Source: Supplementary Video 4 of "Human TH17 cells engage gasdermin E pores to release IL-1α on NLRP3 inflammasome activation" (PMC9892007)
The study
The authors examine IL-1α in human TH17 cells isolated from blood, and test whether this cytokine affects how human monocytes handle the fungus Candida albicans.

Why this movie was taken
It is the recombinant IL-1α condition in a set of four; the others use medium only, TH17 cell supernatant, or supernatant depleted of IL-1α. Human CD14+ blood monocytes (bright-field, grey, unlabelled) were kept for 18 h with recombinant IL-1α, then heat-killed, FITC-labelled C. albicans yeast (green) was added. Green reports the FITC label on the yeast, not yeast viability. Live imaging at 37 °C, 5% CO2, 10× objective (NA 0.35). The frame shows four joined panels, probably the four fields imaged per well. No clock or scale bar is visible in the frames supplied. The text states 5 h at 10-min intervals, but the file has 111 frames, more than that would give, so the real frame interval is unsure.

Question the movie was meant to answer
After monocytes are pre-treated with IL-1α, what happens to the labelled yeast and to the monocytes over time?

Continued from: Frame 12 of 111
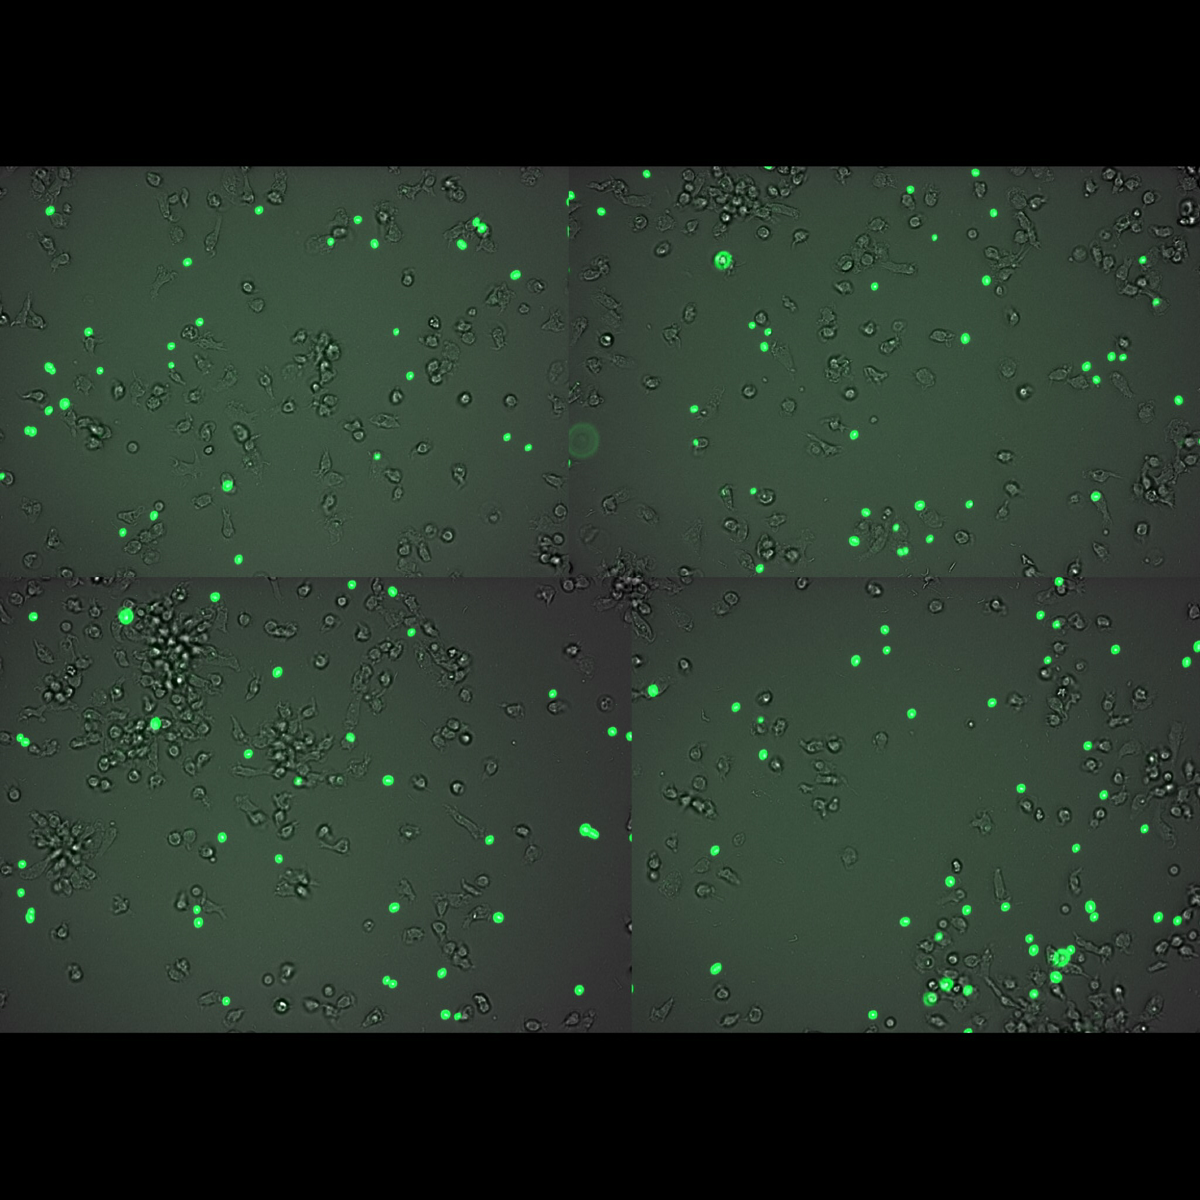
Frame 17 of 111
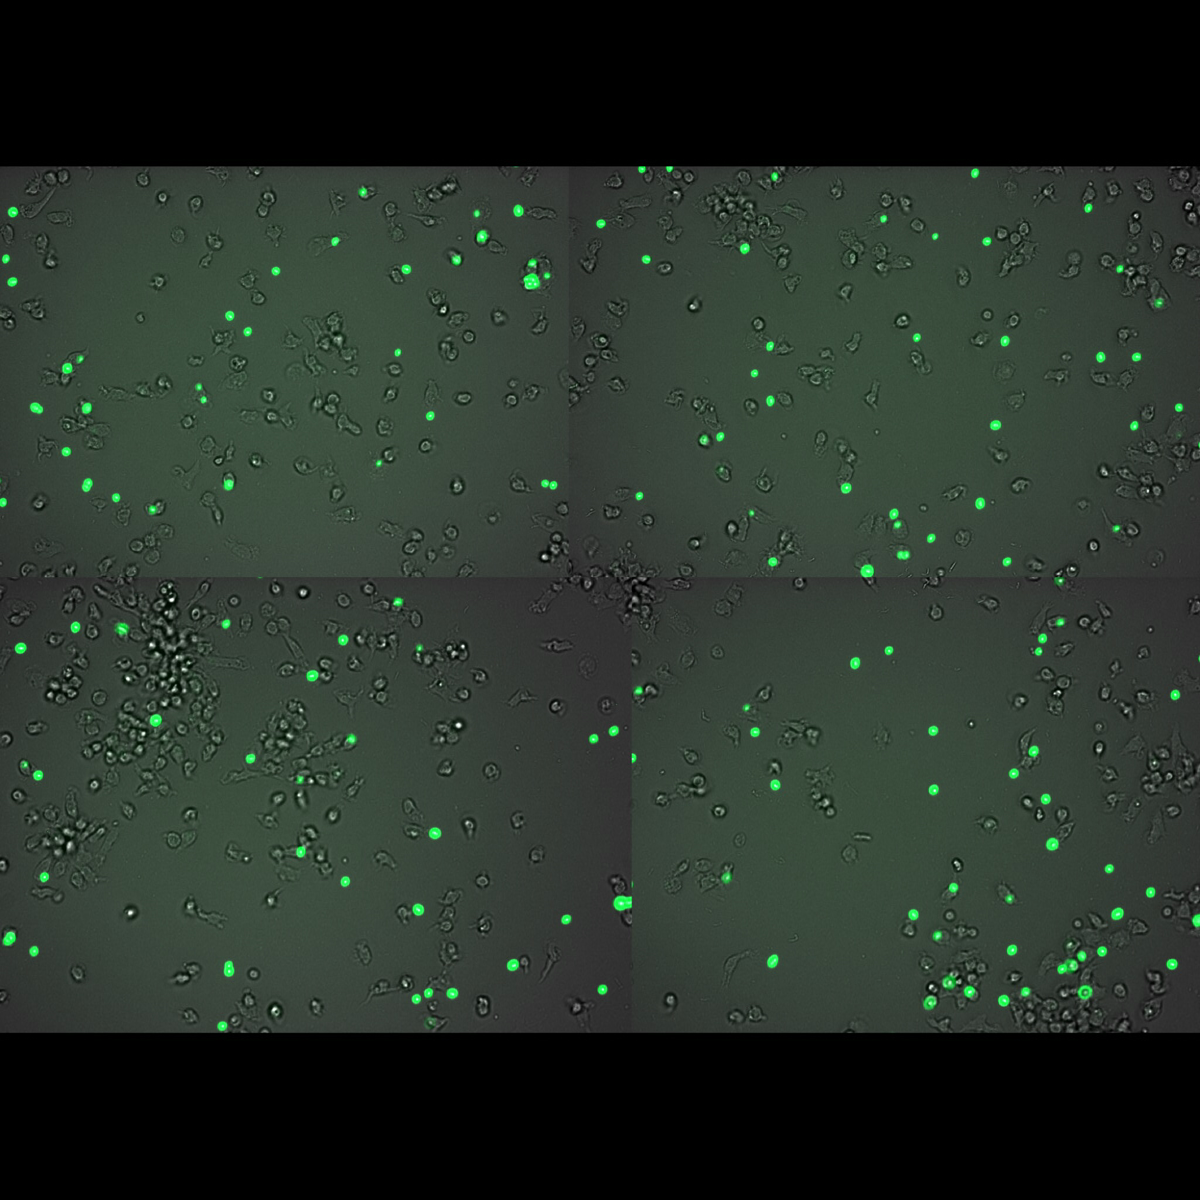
Monocytes are probably starting to internalise yeast, not just bind it. In the sparse zone above the dense group, an elongated monocyte lies beside a bright yeast, then shortens. The yeast now overlaps its body and stays with it while free yeast move on. Its FITC fell by almost half within one frame, between frames 13 and 14, and has stayed at that level since. A single drop followed by a plateau fits a phagocytic cup closing, driven by actin, and rapid phagosome acidification; in mouse macrophages, phagosomes holding heat-killed Candida acidify within a few minutes (PMC4324242). Gradual bleaching would not make such a step, and nearby free yeast remain bright, but masking, defocus or replacement by a dimmer yeast remain possible. In the same field, a yeast now overlaps a monocyte that it previously lay beside, a contact too recent to call uptake.

The bright clump in the dense group has broken up into smaller clusters and singles, so the foothold I inferred there was less stable than it seemed. A large clump has meanwhile settled near monocytes in another field, again by passive delivery. Prey supply is still mostly drift and sinking, with no clear chemotaxis, and most yeast are probably still outside cells.

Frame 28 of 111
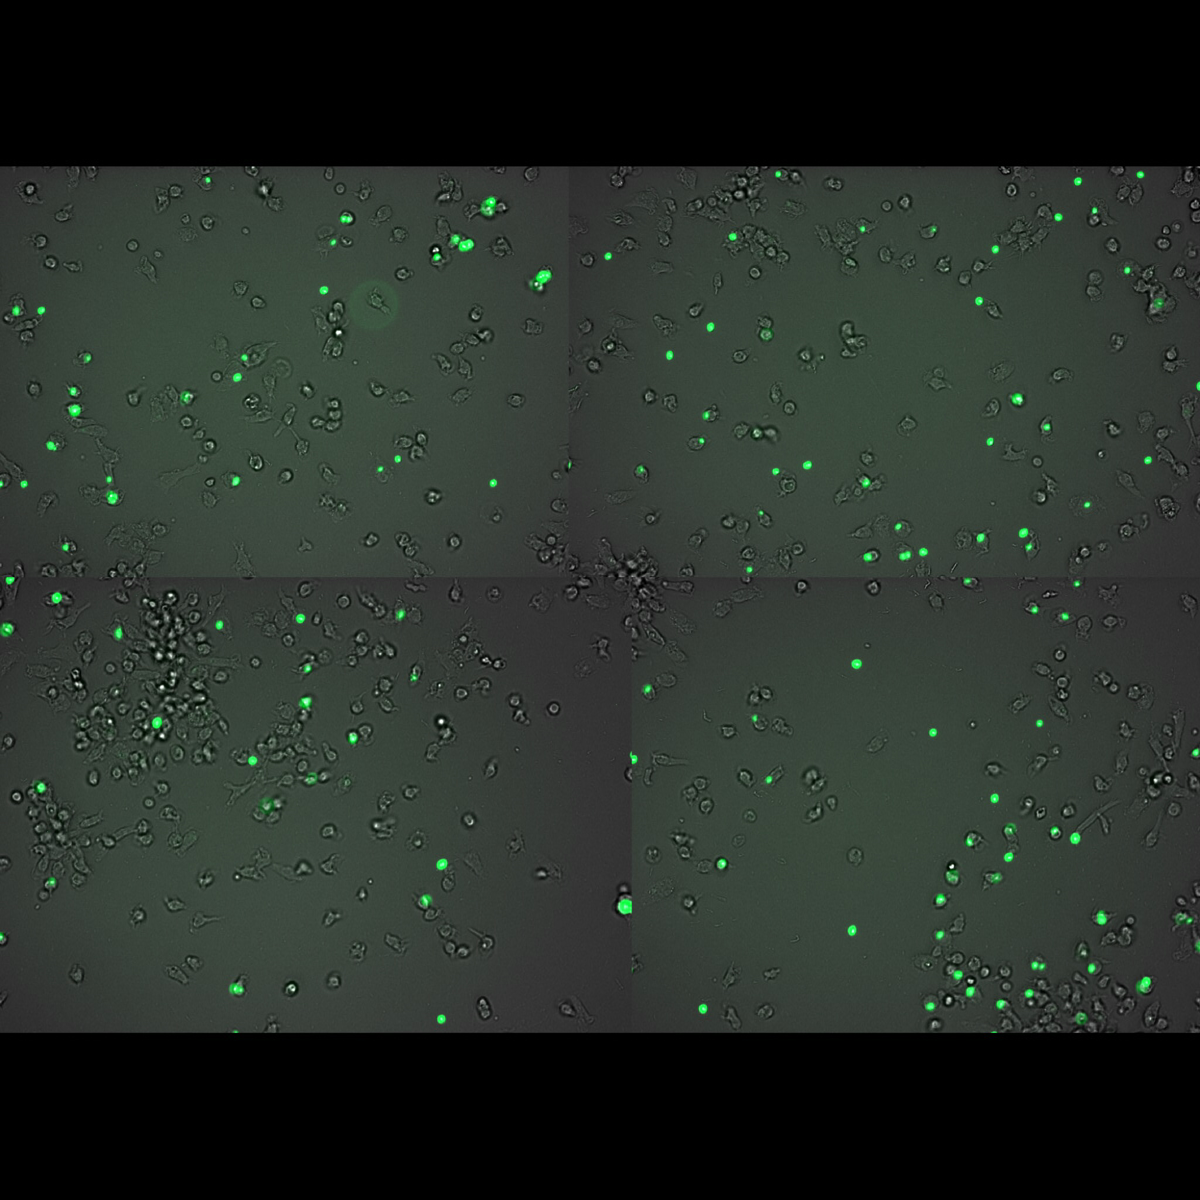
Monocytes are now shifting from chance contact to capture and probable engulfment. About three quarters of the yeast in focus now lie beside a cell, where random placement would give just over 40%, and yeast with no cell beside them have dropped from about 68 at frame 12 to 25. Above the dense group, two or three bright yeast came to lie against one elongated monocyte. The cell then rounded up, and FITC signal now lies unevenly within its outline.

That patchiness need not mean further acidification. The yeast taken near frame 14 has switched between a compact spot and a haze as its cell crawled, while its total FITC stayed about the same. A cell that rounds up probably lifts or spreads its cargo out of focus. A yeast doublet fixed in cell-free space stays bright throughout, so bleaching is an unlikely cause of the earlier abrupt loss.

Drift, now slower, may have removed some free yeast, so their drop is not a count of uptake. Many cell-associated yeast are still bright, so they are either only bound or not yet acidified.

The largest aggregate keeps its yeast but gains few, and lone monocytes do much of the capture, so clustering is not needed for it.

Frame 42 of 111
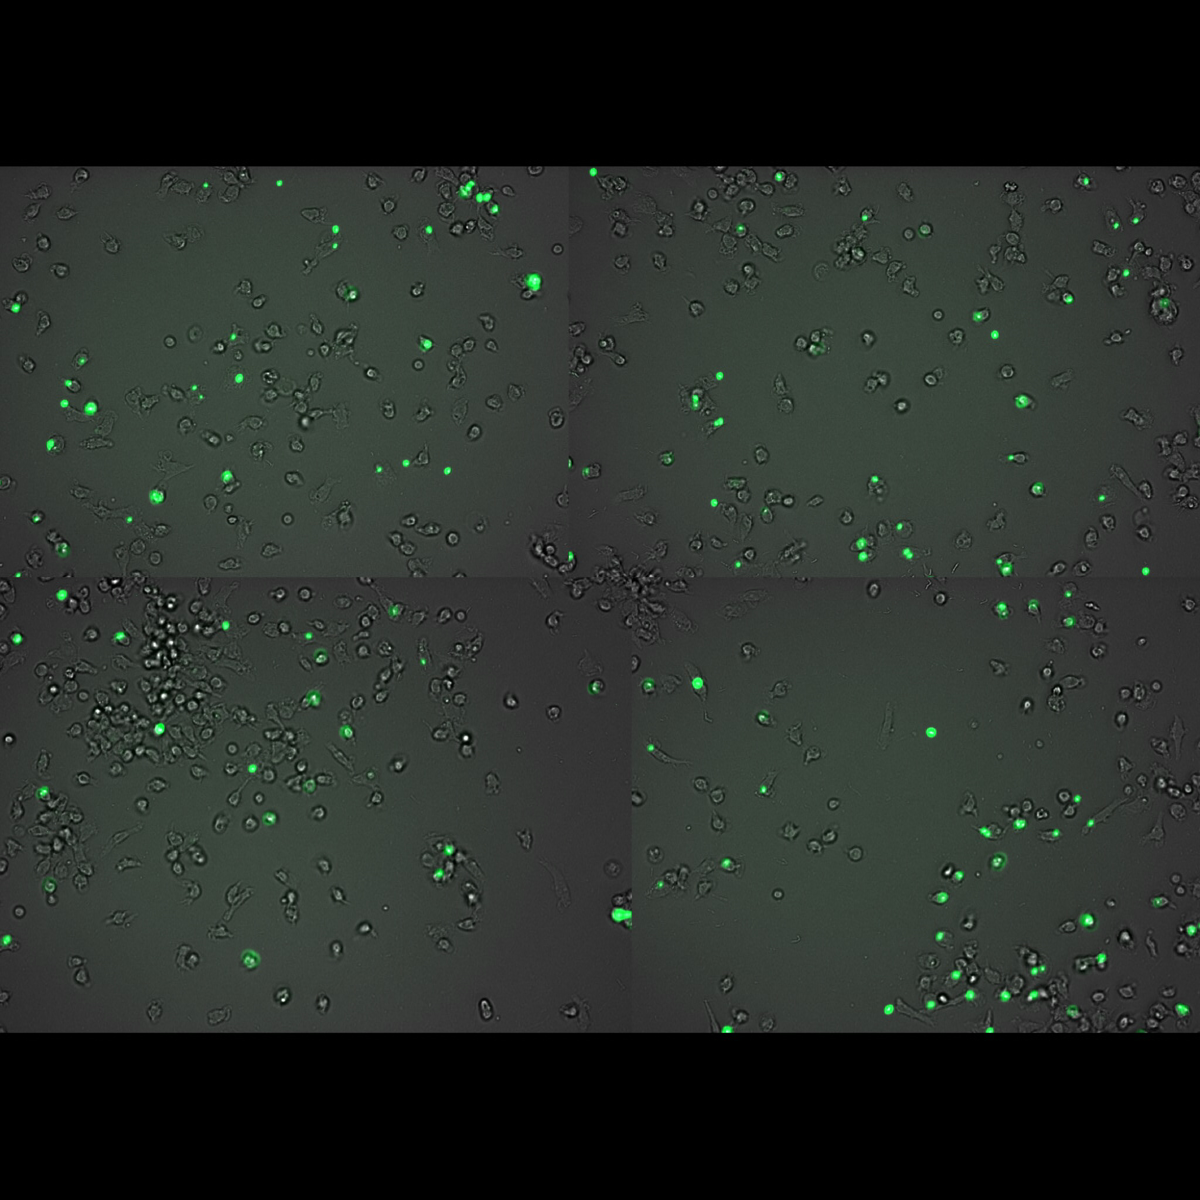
Monocytes have now captured most of the yeast within reach, and many carry the cargo as they crawl: nearly 80% of yeast lie beside a cell. Open areas hold few free yeast. Some drifted into the line of monocytes above the dense group and stayed there, and one has been held at the tip of a stretched monocyte since about frame 28. In the line, two bright yeast came against a rounded cell, whose body soon showed mottled, weaker FITC. This fits engulfment, but the mottling itself may come from the rounded cell lifting its cargo out of focus, or from FITC shed onto the cell, so it does not report acidity. In another field, a yeast-bearing monocyte shifts position with its signal now spread across its outline. A yeast stuck in cell-free space stays bright, again arguing against bleaching.

Several monocytes have also gathered around two yeast that had few neighbours before, the first clustering linked to prey. As they packed in, between frames 35 and 37, the brighter yeast shrank abruptly to a small spot, as enclosure would produce. Signals from feeding cells could have recruited them, but chance crawling could too. Elsewhere, a stretched monocyte came almost against a free yeast, then parted from it, so prey alone does not reliably attract or trigger capture.

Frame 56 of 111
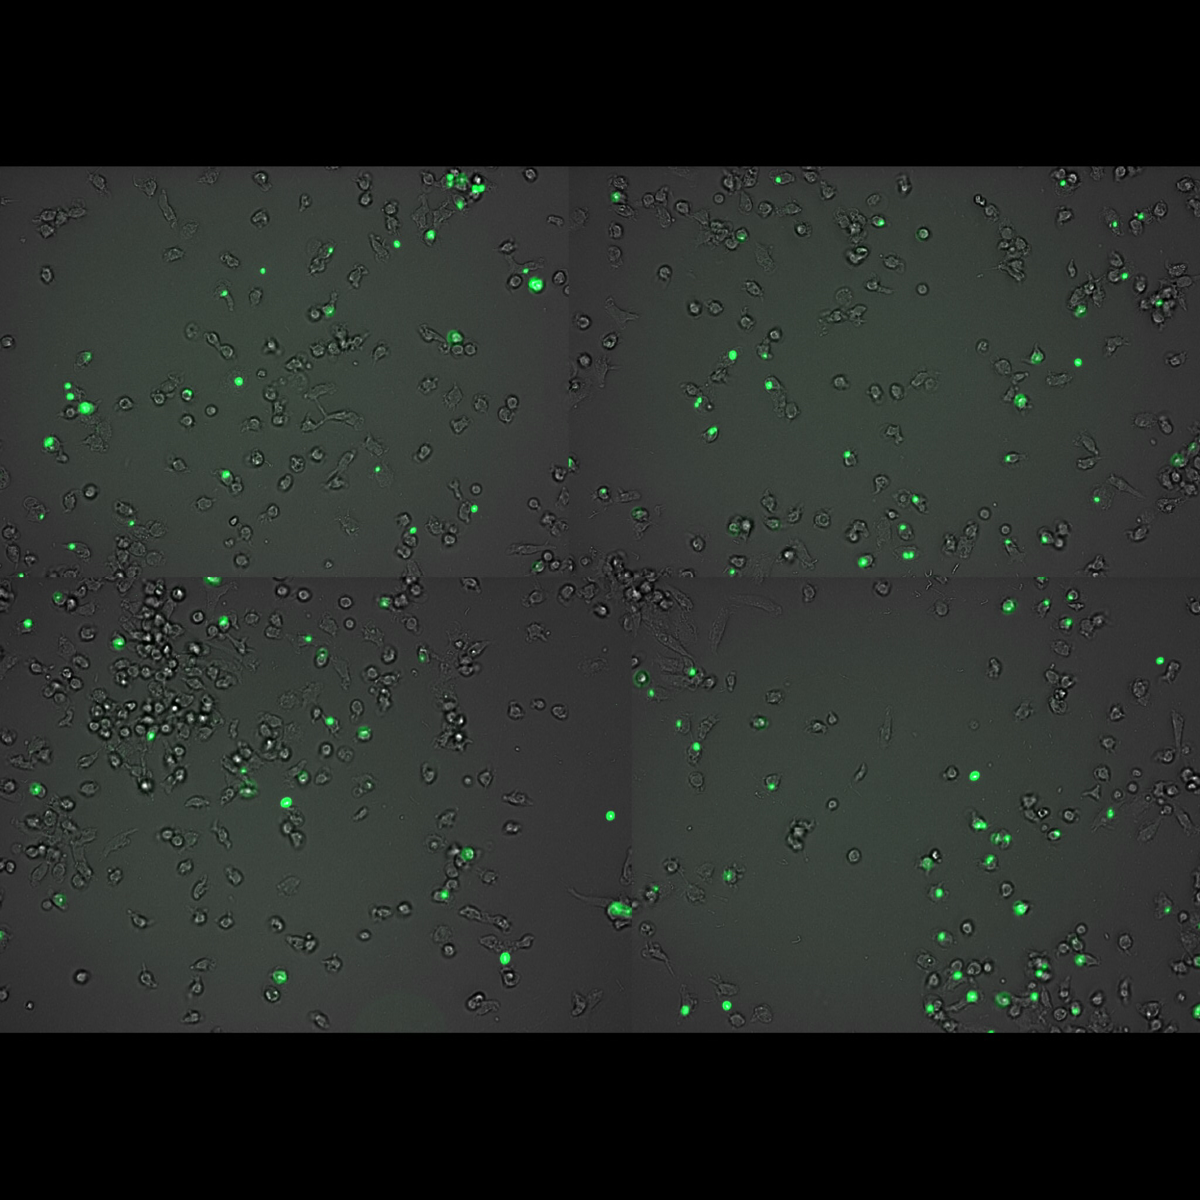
Monocytes have moved mainly from collecting prey to holding and carrying it: about 85% of yeast now lie beside a cell. In the sparse field, a yeast-bearing monocyte changed from one bright spot to weaker, patchy FITC, while in the former line rounded, hazy cells stretched out and showed distinct spots again. Such two-way changes point to cell shape and focus rather than a steady loss of FITC in phagosomes. Yeast-bearing monocytes in the line have shuffled into small groups, still holding most of their cargo.

Contact alone still does not commit a cell to feeding. A monocyte crawled up to the bright free yeast in the open area and lay against it from about frame 51 to 53. The yeast's signal doubled for one frame, probably because the cell lifted it out of focus, and then the cell moved away, leaving it outside. By frame 56 its FITC was back to its level at frame 42, so being touched had not dimmed it and light exposure had not bleached it. Receptor engagement was probably too weak or brief to complete a phagocytic cup.

The monocytes that had gathered around two yeast have since spread apart, so that apparent recruitment was transient and chance crawling is now a stronger explanation. A few bright yeast still arrive, and large clumps remain bright beside monocytes, perhaps too big to engulf quickly.

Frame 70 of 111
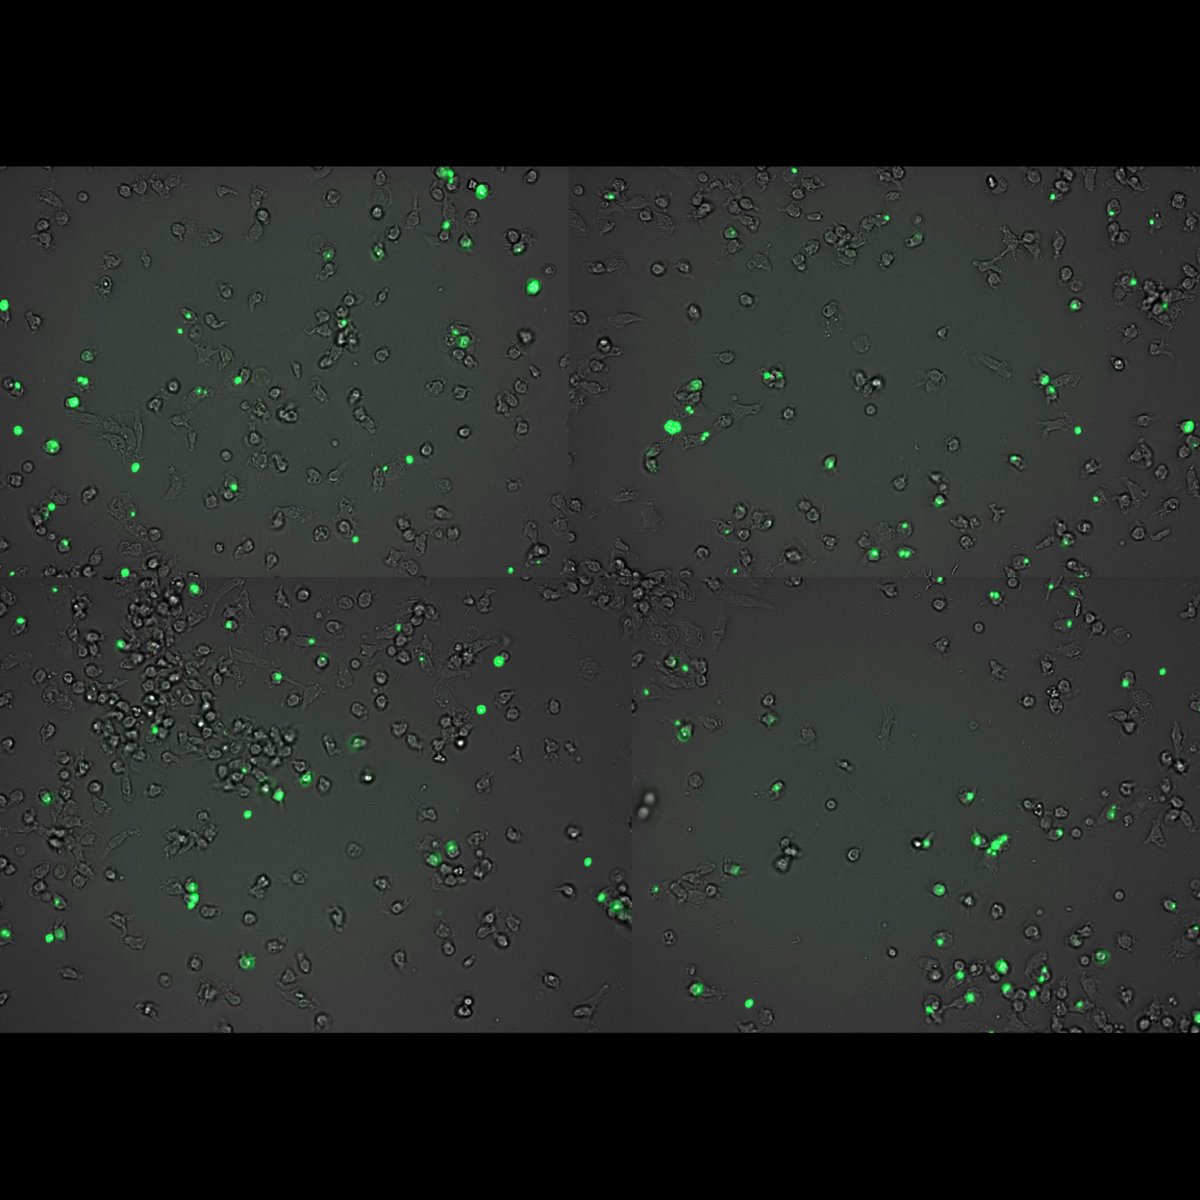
Monocytes are still collecting prey while fresh yeast keep sinking in, so the number of free yeast cannot measure clearance. In the sparse field, the bright yeast that a monocyte had touched and left is now taken, probably by the same cell returning. A stretched monocyte reached it by frame 58. Its FITC swelled for one frame, fell by about 40% between frames 60 and 61, and stayed near that level as the cell carried it. After many frames of steady signal, such a step fits a phagocytic cup closing and fast phagosome acidification, with masking by the cell as the main alternative.

Large prey draws a collective response. At the edge of another field, a clump landed near frame 58, monocytes packed against it within a few frames, and its signal became irregular. Elsewhere in that field, a second large clump landed by frame 64 and drifted in open space until, by frame 70, monocytes on several sides had stretched to meet it. Yeast-bearing monocytes in the former line likewise drew into one tight cluster just after a bright new yeast settled between them. Short-range chemoattractants could explain these convergences, and their repetition around prey revives prey-linked recruitment, but nearby cells, chance crawling and sticking remain possible. Many captured yeast are still bright, so FITC loss is uneven, not general.

